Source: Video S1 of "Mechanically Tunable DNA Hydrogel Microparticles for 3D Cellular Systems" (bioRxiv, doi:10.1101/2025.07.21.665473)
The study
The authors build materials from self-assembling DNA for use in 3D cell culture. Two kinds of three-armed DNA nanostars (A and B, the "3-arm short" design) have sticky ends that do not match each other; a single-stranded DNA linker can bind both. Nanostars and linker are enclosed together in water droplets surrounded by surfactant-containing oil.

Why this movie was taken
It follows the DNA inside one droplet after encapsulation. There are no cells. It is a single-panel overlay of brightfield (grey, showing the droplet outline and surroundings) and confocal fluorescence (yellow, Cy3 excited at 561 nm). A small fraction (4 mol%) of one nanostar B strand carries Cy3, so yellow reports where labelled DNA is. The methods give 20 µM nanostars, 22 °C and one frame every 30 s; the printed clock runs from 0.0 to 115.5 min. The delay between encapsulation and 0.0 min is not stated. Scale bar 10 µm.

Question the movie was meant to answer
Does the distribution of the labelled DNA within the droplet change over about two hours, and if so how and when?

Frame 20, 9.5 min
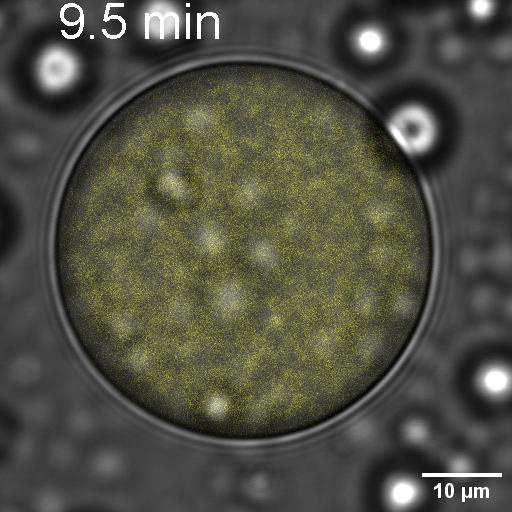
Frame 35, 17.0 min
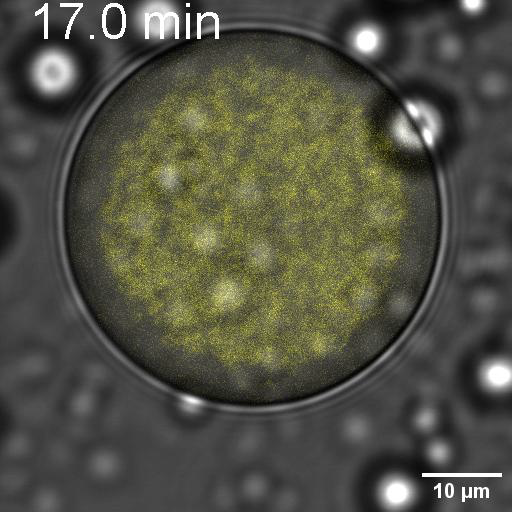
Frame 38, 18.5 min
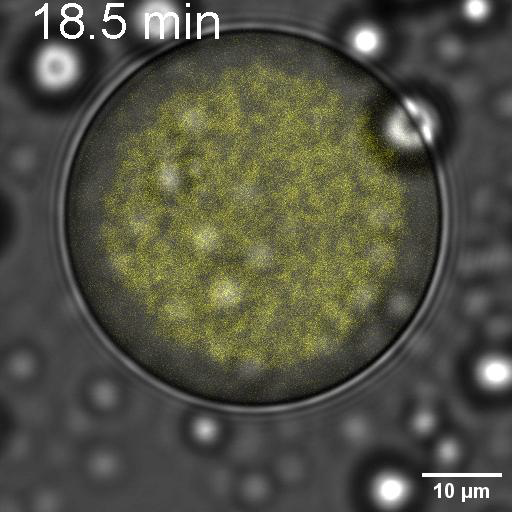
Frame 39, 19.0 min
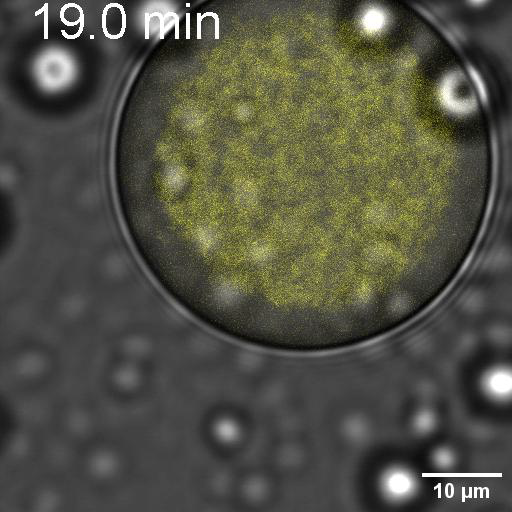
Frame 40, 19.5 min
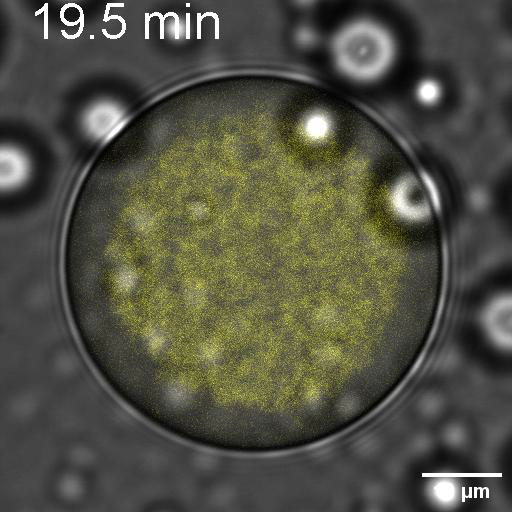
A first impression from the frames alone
A passive DNA network contracts as one affine body without breaking up or coarsening into liquid drops. Seen: after patchiness appears, outline and internal strands draw in by matching fractions (9-10% between 9.5 and 17 min, 4-5% between 72 and 85 min). Width falls from about 41.5 to 23 µm with no visible fragmentation. Domains about 2 µm across at 9.5 min and gaps about 1 µm late on suggest that feature size shrinks roughly with the body, so the number of domains across it stays about the same. Established: demixing liquids coarsen and round up, and other nanostar systems often form coalescing spherical drops. Inference: bonds percolate before coarsening can proceed, and demixing stress is then released as macroscopic shrinkage, as in viscoelastic phase separation. Shrinkage this large without motors or tearing is unusual.

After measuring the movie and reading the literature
DNA gel shrinks uniformly at first, then departs
In the one droplet filmed, a network of self-assembling DNA pulls itself together without motors, and for about twelve minutes its fine internal pattern shrinks in exact step with its outline; afterwards the visible outline shrinks faster than the pattern inside it, for reasons that one focal plane cannot settle.

Tests needed but impossible here come first: there is no z-stack, second formation movie or contraction movie without linker. Everything below is one droplet in one plane, and the cause is untested.

The DNA starts uniform, becomes patchy, and ends as one compact body. The first reader proposed that it contracts affinely throughout with the number of internal domains conserved. The movie supports affine contraction early on, not throughout.

The body shrinks from 44.0 µm at 9.5 min to 23.6 µm at the end while the droplet barely changes. I tracked internal texture separately from the outline. From 7 to 19.5 min both scale by 0.837, equally in both in-plane directions. They agree within 0.5 percentage point in 6 of 6 two-minute steps, whichever contour defines the outline. Core and rim contract alike, and known synthetic shrinkage is recovered to 0.1 point. Eight minutes after frame 20 the pattern correlates 0.72 if rescaled and 0.18 if not. In this droplet a connected network is drawing in, not clusters drifting or drops merging. Before frame 9 tracking is too noisy to say.

Then the match breaks. Between frames 40 and 171 texture lags the outline in 26 of 32 steps, by all four outline measures, including the interval where the reader saw a match. After frame 173 no consistent difference remains, so the lag is not a steady trend either. Pattern memory also decays, to 0.16 after 24 min from frame 20.

Domain size is less decisive. Wavelength falls 25% while width falls 42%, and domains across the body drop from 13.5 to 10.4, where affine shrinkage predicts about 12.1. But the excess drop falls between frames 24 and 56, around stage jumps and a change in edge sharpness, and later frames fit an affine prediction. Slight relative coarsening is possible, not shown.

The later gap could be optical, if the plane leaves the equator, or real, through rim loss or bond remodelling. Apparent signal loss to 62% fits the first, but also bleaching. A few faint specks lie outside the body.

The source reports shrinkage into one body, an area-fraction curve and a falling peak count, and infers nanoscale phase separation. It measures no strain. Its linker-free control shows only that no particles are released. Fluid-expelling passive gels and network phase separation driven by mechanical relaxation are known. What is left is a measured stretch of uniform early strain in one DNA gel: a modest new case of a known kind.

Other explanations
1. The later mismatch is optical: the fixed plane leaves the body's equator, so the visible chord shrinks faster than the material. FOR: stage or focus jumps near frames 34-40 and an edge-sharpness change there; the body drifts up to 4 µm off the droplet centre; apparent signal loss. AGAINST: no direct evidence of depth change. Probability 0.45.
2. The later mismatch is real: rim loss, faster rim compaction or bond remodelling. FOR: specks outside; dimmer rim late; core strain below rim strain in four later intervals, mostly within error (-1.21/-1.44, -0.62/-0.72, -0.31/-0.53, -0.13/-0.60). AGAINST: between frames 40 and 170 the tracked rim strain is itself below the outline strain; specks carry little signal. Probability 0.4, not exclusive of 1.
3. Loose clusters migrating inward. AGAINST after 9.5 min: one displacement field with about 1-2 px residual. Before frame 9 tracking is near noise, so the paper's early 'smaller clusters' stage is untested. Probability after 9.5 min 0.05.
4. Ordinary liquid coarsening. AGAINST: wavelength does not grow overall; texture persists. FOR: a transient rise at frame 56, and wavelength falls less than width. Probability 0.04.
5. Bleaching or display artefact. May explain late intensity loss; cannot move tracked texture. Probability for the contraction itself 0.01.
6. Droplet shrinkage by water loss. AGAINST: droplet area falls about 9%, body area fourfold. Probability 0.01.

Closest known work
Nearest: PMC13327248 (opened, passages), the published version of the source: same shrinkage into one body. Left as new: only the strain measurement, that texture and outline contract together early and part later, in one droplet.
PMC10355138 (opened, passages): passive colloidal gels compact and expel fluid, with activity concentrated near the moving edge (one of its two gels compacts more uniformly). Same: motor-free syneresis. Differs: core and rim strain are equal here early on.
PMC7875975 (opened, passages): network-forming phase separation governed by mechanical relaxation and solvent permeation. Same: connected dense network. Differs: simulation; pore size grows as t^1/2 with strand rupture.
PMC8641940 (opened, passages): DNA nanostar gels by equilibrium or arrested phase-separation routes; no macroscopic contraction in the passages read.
PMC7912653 (opened, passages): DNA gel microbeads that swell and shrink on added strands; triggered after formation.
PMC10044877, PMC10275875 (titles and openings only): liquid DNA droplets.

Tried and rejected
- 'Affine throughout' and 'conserved domain number': rejected or unsupported.
- My own first reading that the pattern clearly coarsens: withdrawn, because from frame 56 the data fit an affine prediction.
- Contour choice as the cause of the later mismatch: rejected, all three thresholds and a second moment agree.
- Spectra without a high-pass filter were dominated by shading.
- Links 172-173 and 215-216 failed registration; totals across them are not used.
- Block matching before frame 9 is near noise (correlation 0.32-0.35), so onset is unmeasured. Several 4 min matches with large rotation also failed.
- Specks were not tracked to a source. Literature: 10 searches of open titles and abstracts.

